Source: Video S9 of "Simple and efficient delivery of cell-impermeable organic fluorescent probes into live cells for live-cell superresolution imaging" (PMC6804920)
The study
The authors design peptide vehicles, including one called PV-1, and test whether simply incubating live cultured cells with a vehicle plus organic fluorescent probes that do not cross the cell membrane gets the probes inside. They then use the labelled cells for live structured illumination microscopy (SIM), a superresolution method.

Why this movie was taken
It is an enlarged region of a larger dual-colour SIM recording of live U-2 OS cells expressing SNAP-Sec61β, a tagged protein of the endoplasmic reticulum (ER). Cells were incubated for 1 h with PV-1 (4 µM), SNAP-Alexa 488 (5 µM, labels the ER) and Morph-Alexa 647 (3 µM, labels lysosomes). The colours are not spelled out in the caption; green is taken to be the ER and magenta lysosomes. Single panel, 22 frames; the printed clock runs from 00:00 to 02:48 (read as min:s), about 8 s per frame if evenly spaced. The label "5 frames/s" is taken to be playback speed. Scale bar 1 µm, from the matching figure panel.

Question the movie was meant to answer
How are lysosomes and the ER positioned relative to each other, and does this change over time?

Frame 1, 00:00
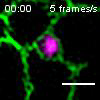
The ER in this thin part of a U-2 OS cell is a network of membrane tubules joined at three-way junctions, and Sec61β, a translocon subunit anchored in its membrane, marks it through SNAP-Alexa 488. Lysosomes, the acidic degradative organelles labelled by Morph-Alexa 647, lie among these tubules. Other work shows that ER tubules grow, slide and fuse along microtubules, that lysosomes travel on the same tracks, and that the two are tethered at contact sites where lipid and calcium can pass and which affect lysosome positioning. The recording asks whether their arrangement holds or changes over nearly three minutes.

At the start, a single lysosome, roughly half a micrometre across, sits inside an almost closed ER loop about 0.8 µm wide. Tubules tie the loop to the surrounding network above, toward the thicker neighbouring tubule, and on the opposite side, so it is part of the network. The lysosome lies off-centre, close to the loop's far wall, with a dimmer gap toward the thicker tubule; its closest membrane could be in contact, but SIM cannot resolve a tether of tens of nanometres. In one optical plane, the loop could be a ring of tubules or a section through a more complete wrapping. One frame cannot show whether the lysosome is held there or only passing through.

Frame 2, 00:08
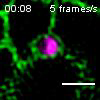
The ER network around the lysosome rearranges within about 8 s, while the lysosome and the ER loop around it stay together. The thick neighbouring tubule has bent away, shifting its junction by roughly half a micrometre, and its crisp bridge to the loop has given way to dim, beaded membrane about 0.3 µm long that now reaches the loop's lower side. The tubule above has straightened but still reaches the loop. Microtubule motors or tension along the tubules probably drive this. The broken, striped ER below is more likely tubules moving during the several exposures of one SIM image than real fragmentation, and the dim link beside the loop probably has the same cause rather than being a severed connection.

The lysosome moves less than about 0.1 µm, and the loop widens slightly on the side facing the thick tubule. Faint lysosomal signal extends into the gap noted earlier, so the organelle may fill more of the loop than its bright part suggests. Staying together while the network moves favours local confinement or tethering, but one interval cannot separate these from a lysosome merely pausing.

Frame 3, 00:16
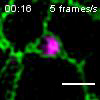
The ER loop changes shape under the pull of its network while the lysosome stays almost in place, shifting by less than about 0.1 µm. The wall facing the thick tubule is drawn out into a small triangular mesh of membrane, pointing at a junction that has moved about 0.3 µm. Only a thin, dim stretch separates the two, so the weak link seen at 00:08 persists and now meets the tip of this mesh. On the opposite side a continuous tubule now runs from the loop to a three-way junction, which supports the earlier reading that the broken ER was moving rather than fragmented.

The upper tubule's attachment has slid roughly 0.15 µm along the loop, as mobile ER junctions do elsewhere. Tension from these three links probably turns the ring into a teardrop. The far wall still follows the lysosome's edge closely, consistent with adhesion there, though the lysosome could simply be an obstacle on which taut tubules rest.

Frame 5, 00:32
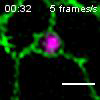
The ER secures its link between the lysosome's loop and the thick neighbouring tubule, while the loop loses its pointed, teardrop shape. By 00:24 a continuous tubule spans the dim stretch seen at 00:16, and it persists at 00:32, about half a micrometre long. The small triangular mesh has closed over the same interval, and its corner has drawn back toward the loop by roughly 0.2 µm. Probably its sides zipped together, feeding membrane into the bridge; such ring closure is a known, tension-driven ER remodelling step (PMC11494354). At 00:32 the wall facing the thick tubule is a short, straight side between two corners, one of which carries the bridge. The point is lost while this bridge is well connected, so the earlier teardrop probably reflected the extra mesh more than simple pulling.

The upper attachment has slid nearly 0.2 µm toward the far side, and the junction beyond the far wall has shifted only slightly. The lysosome has moved only about 0.1 µm, toward the upper tubule, and remains enclosed. The membrane on its near side and above it thus turns over faster than it moves, which fits confinement, although a paused lysosome remains possible.

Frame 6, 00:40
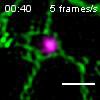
The ER shifts its anchoring from the thick tubule toward the loop itself. The descending tubule, which branched at the far end of the bridge at 00:32, now meets the loop's underside, about 0.6 µm away. Its junction probably slid along the bridge, consuming the shared stretch, though 8 s sampling cannot exclude detachment and refusion. The bridge secured at 00:32 was therefore short-lived. Only a thin strand now points toward the thick tubule, with a dim gap that could be a break or membrane blurred by motion.

Near the new junction, tubules enclose a narrow mesh, and the loop's wall facing the thick tubule moves outward by roughly 0.2 µm, lengthening the loop. The upper attachment slides back about 0.15 µm, leaving a possible opening beside it. The lysosome shifts only about 0.1 µm and remains next to the far wall as space opens on its other side. This favours adhesion there over tight caging by the whole loop, although it may simply be idle.

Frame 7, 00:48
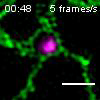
The ER re-forms a rounded loop around the lysosome and regains a nearly continuous link to the thick tubule. The upper wall, flat with a possible opening at 00:40, now arches without an obvious break about 0.8 µm across. The narrow mesh by the descending tubule is gone, but that tubule still meets the loop's underside, so its new junction has lasted another 8 s. Toward the thick tubule, a short chain of membrane with a small mesh replaces the dim gap; either tubules fused anew, or the link had only been blurred by motion. Tubule sliding and ring closure probably shorten the loop, although its dim lower corner may not be sealed.

The lysosome's bright part moves less than 0.1 µm and stays beside the far wall, while its fainter signal again extends into the loop. The links above it and toward the thick tubule have been remodelled, whereas the tubule leaving the loop's far lower corner has kept its course since 00:16, its junction shifting by no more than about 0.2 µm. The calm side of the network is therefore the side the lysosome lies against. Local confinement or adhesion at that wall still fits, but an idle lysosome beside a steady tubule would look similar.

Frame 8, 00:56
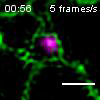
The ER turns the rounded loop into an angular mesh around the lysosome, and its wall toward the thick tubule no longer looks continuous. The upper wall has flattened and come down, the lower wall has dropped by about 0.15 µm, and the upper tubule's attachment has slid roughly 0.3 µm toward the thick tubule. As that tubule draws away by about 0.3 µm, the link to it thins to a faint strand, and the small mesh within it appears as a clear ring about 0.4 µm across. Straight sides between junctions are what membrane tension would produce as attachments slide; the gap could be a real opening or blurred, moving membrane.

The lysosome shifts about 0.1 µm toward the upper wall, now lying against it and still beside the far wall, while the lower wall separates from it. The lower membrane was therefore not firmly bound to it. Persistent apposition at the far wall still favours a local tether, though an idle lysosome is not excluded.

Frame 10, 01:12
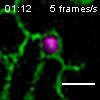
The ER replaces the roomy mesh with a close-fitting ring around the lysosome. At 01:04 the mesh, still about 1 µm wide, shows a nearly continuous wall toward the thick tubule, so the 00:56 gap resealed or was only blurred. By 01:12 the ring is about 0.6 µm across, with dim, patchy membrane beside the lysosome on that side. The old wall was probably drawn outward, becoming the tubule now about 0.5 µm away, joined to the ring by a short, nearly continuous link. A new tubule may have fused across, or existing membrane zipped inward; the 8 s gap hides which.

The descending tubule now stops just short of the ring, while beyond the far wall a three-way junction carries a side branch with an apparent free tip.

The lysosome moves less than 0.1 µm between 00:56 and 01:12. Its faint extension is no longer distinct and its outline is slightly narrower, though its label has also been fading steadily. A ring matching its size strengthens the case for close ER–lysosome association, but does not require tethering: tension makes ER loops shrink elsewhere (PMC11494354), and a loop closing around an organelle would stop at its surface.

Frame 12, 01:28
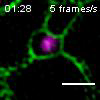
The ER opens the tight ring into a closed polygon about 1 µm wide around the lysosome and re-anchors it to different neighbours. By 01:20 the ring has stretched toward the thick tubule's side, with small meshes above the lysosome, and the descending tubule is gone. A long tubule appears beyond the far wall, joined to the loop only faintly. By 01:28 it has probably been drawn in and zipped onto that wall: the gap has closed, and tubules leave both far corners along its former path. The small meshes have disappeared, probably by ring closure, while a broken chain marks the old side.

The lysosome's bright part moves only about 0.1 µm, away from the far wall, leaving a narrow dark gap. Its dimmer flank now faces that wall, while its edge meets the upper one. The close fit at 01:12 was therefore transient, and the earlier case for a fixed far-wall tether weakens; shifting contacts, loose enclosure or an idle lysosome fit better.

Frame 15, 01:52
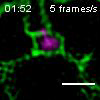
A small lysosomal body reaches the lysosome's ER enclosure, while the ER shrinks the polygon into a compact box. By 01:36 the wall toward the thick tubule has come inward, leaving an open upper corner, and a continuous tubule replaces the broken chain on that side, so the chain was probably moving membrane. At 01:44 the far-side tubule seems detached; by 01:52 a patchy strand links the box to a new branched junction there.

At 01:44 faint lysosomal signal lies on the ER about 0.7 µm from the lysosome, and by 01:52 a brighter spot on the upper ER wall, roughly 0.4 µm from its centre, joins it through a thin neck. The wider recording from which this view was cut shows a faint, motion-streaked lysosomal object about 1.8 µm away at 01:36, outside this field. The simplest reading is therefore a small, fast-moving lysosome or vesicle that arrives, rather than a tubule growing out of the resident one, although its identity from one image to the next is inferred. The overlap suggests contact without proving fusion or membrane exchange.

The main body moves less than 0.1 µm and, apart from the neck, shows no clear change of shape. It stays put while a smaller organelle comes to it, so local confinement remains possible but unproven.

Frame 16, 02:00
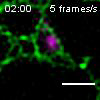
The ER pulls the compact box into a tall triangle, its peak about 0.7 µm above the lysosome, and rebuilds its connections on both sides. The flat upper wall is gone, and the walls now converge on the upper tubule. Toward the thick tubule, several meshes replace the single bent tubule and beaded strand. So much membrane in 8 s suggests that existing network slid in, perhaps with new fusion. Beyond the far wall, the branched junction has become compact, and faint paired strands from the enclosure stop just short of it, possibly blurred by motion.

The neck is gone and the lysosome is compact again, having shifted about 0.1 µm toward the far wall. Faint patches of lysosomal signal lie near the triangle's peak, and in the wider recording they trail along the ER to nearly 2 µm away. The small body has therefore probably separated and is moving off, its signal smeared during the exposures, while the resident lysosome stays. The slanting far wall again follows the main body's edge, so that contact can return after the gap at 01:28, favouring repeated, reversible apposition over a permanent tether.

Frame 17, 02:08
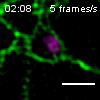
The ER widens the enclosure around the lysosome and re-forms its connection beyond the far wall. The wall toward the thick tubule moves outward by about 0.2 µm, making the enclosure roughly 1 µm wide. The several meshes beside it give way to a simpler one, probably through sliding and ring closure. Beyond the far wall, a nearly continuous tubule replaces the compact junction and its gap, so 8 s was enough to reconnect them, unless the gap was only motion blur. The beaded strand below is probably a tubule moving during exposure.

The lysosome's centre shifts less than 0.1 µm, but its signal spreads out and elongates along the far wall: its peak drops by about a quarter while its total falls much less. Deformation, rotation or a change in focus could do this, on top of the steady fading of the label. A short ER hook now reaches its lower end, a possible new contact, with a small gap between hook and far corner. The small lysosomal patches have left the triangle's peak; the wider recording shows only a faint patch about 1.5 µm away, consistent with the small body having moved off. Continued far-wall apposition during this expansion favours local association over a tight cage.

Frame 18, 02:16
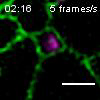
The ER contracts the broad enclosure into a compact, nearly continuous ring around the lysosome and gathers its links at new corners. The wall toward the thick tubule moves inward by about 0.25 µm and the lower wall rises by about 0.2 µm, while the peak flattens. The small mesh outside the ring is gone; its branches now converge beside the ring, probably through ring closure and junction sliding. The beaded strand below becomes a nearly continuous tubule meeting the lower corner, which supports the earlier reading of a tubule moving during exposure. Beyond the far corner, the link now looks thin and beaded, leading to a branched junction, so it may be stretched or moving.

The lysosome again shifts less than 0.1 µm. It shortens a little, from about 0.63 to 0.55 µm, but stays elongated, with its brightest part toward the far wall, so the change of shape has only partly reversed. The hook is no longer distinct and may have merged into the lower wall, which now closely approaches the lysosome, while a narrow gap appears at part of the far wall. Contacts thus seem to move around its surface, favouring loose, shifting association over one fixed tether.

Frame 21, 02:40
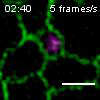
The ER builds new closed meshes below the lysosome's enclosure, while the ring around it tightens and then loosens. A faint beaded tubule appears beside the descending tubule at 02:24 and meets it at 02:32, where another tubule also branches off toward the far side. Most of these links remain at 02:40. Fusion of growing or sliding tubules into three-way junctions would explain this, though existing ER may have moved into the plane. The thin link beyond the far corner is interrupted at 02:24, then nearly continuous.

The far wall is indistinct against the lysosome at 02:24, but by 02:32 a nearly continuous ring fits it closely. At 02:40 gaps appear in the upper and lower walls, either openings or blurred membrane, while the wall toward the thick tubule now approaches the lysosome's lower edge.

The lysosome shifts less than 0.1 µm despite this. A repeated close fit strengthens the case for reversible association, but an idle lysosome in moving ER is still possible.

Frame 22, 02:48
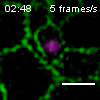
The ER draws its close-fitting ring out into a tall, open loop around the lysosome and opens the mesh below it on the thick tubule's side. The far-side mesh remains, now bounded below by a dim, beaded strand. The peak rises by nearly 0.2 µm, leaving a space above the lysosome. Toward the thick tubule, what was one shared wall is now two nearly parallel strands. They may have unzipped, or the stub above the old wall may have extended into a new side; 8 s sampling hides which. The junction below has shifted, and a straight tubule replaces the bent link beyond the far corner, stopping just short of the broken far wall. Those breaks may be moving membrane.

The lysosome becomes rounder and shifts only about 0.1 µm, settling near the wall toward the thick tubule. Across the recording it never strays more than about 0.2 µm between any two positions, and it stays among ER tubules whose shape and contacts keep changing. This favours persistent, flexible association over a rigid cage, but does not prove tethering; a nearly stationary lysosome could look similar.

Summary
The ER in this U-2 OS cell is a network of membrane tubules, continually remodelled by sliding junctions, probable fusion and ring closure, likely driven by microtubule motors and membrane tension. One lysosome sits inside an ER loop tied to that network. From 00:00 to 00:32 the loop changes shape as its bridge to a thick tubule dims and then sharpens again. By 00:40 a descending tubule has moved its junction about 0.6 µm, onto the loop. The far-side link, beside which the lysosome lies, changes least, keeping its course from 00:16 to 00:48. The loop then becomes an angular mesh (00:56), a close-fitting ring (01:12), a polygon (01:28), a compact box (01:52), a triangle (02:00) and a broad enclosure (02:08). It tightens again at 02:16 and 02:32, and ends as a tall, open loop (02:48). Throughout, the lysosome shifts about 0.1 µm or less between successive frames, stays within a range of about 0.2 µm and ends less than 0.1 µm from its start. A small lysosomal body probably arrives at 01:44–01:52 and moves off by 02:00–02:08; the resident lysosome elongates at 02:08. Its label fades to roughly two-fifths of its starting signal, as other lysosomes in the wider recording also fade, so its dimming is mainly bleaching. Some ER gaps may be motion blur.

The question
The movie answers partly. It clearly shows, for this one lysosome, that the organelle stays among closely surrounding ER tubules in every frame, while their arrangement changes within 8 s. ER membrane fits it closely at 01:12 and 02:32, but leaves wide spaces at 00:40, 02:08 and 02:48. Apposition is frequent at the far wall, yet a gap opens there at 01:28 and the wall is close again by 02:00, so contacts appear reversible. The frames do not show whether the lysosome is tethered, caged or simply idle: SIM cannot resolve tethers, and one plane cannot reveal full wrapping. The wider recording shows that such stillness is not universal: one other lysosome in the cell moves up to about 1 µm in 8 s, while another also stays nearly in place.

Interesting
1. The lysosome hardly moves while nearby ER junctions shift by 0.3–0.6 µm in 8 s. It may be an anchor or obstacle that shapes the ER. The low mobility is clear, since the view is fixed and other lysosomes in the cell travel; the role is a guess. In U-2 OS cells the ER protein SNX19 tethers endolysosomes and slows them (PMC8316374), so a tether is plausible. Moving lysosomes with an inducible motor, or depleting SNX19 or the VAP–ORP1L tether, would show which organelle positions the other.

2. The ER ring repeatedly tightens to lysosome size and reopens, but never closes, whereas small empty meshes nearby, about 0.4 µm or less, vanish within 8–16 s (after 00:16, 00:40, 00:56, 01:20 and 02:00). Membrane tension makes ER loops shrink and close elsewhere (PMC11494354), so the lysosome may simply hold its loop open; contacts that form and release could also contribute. I am moderately sure of the pattern, but not its cause. Faster volumetric imaging with a contact-site reporter, comparing loop lifetimes with and without a lysosome inside, would test it.

3. A small lysosomal spot joins the lysosome by a thin neck at 01:52, after faint signal 1.8 µm away at 01:36 (seen only in the wider recording) and 0.7 µm away at 01:44; faint patches lead away along the ER at 02:00. This looks like a brief visit by a small lysosome or vesicle rather than a tubule growing from the resident one. Confidence is moderate for a visitor and low for any exchange of contents. Faster imaging with two sequentially loaded lysosomal cargoes and a LAMP1 membrane marker would show whether material passes between them.

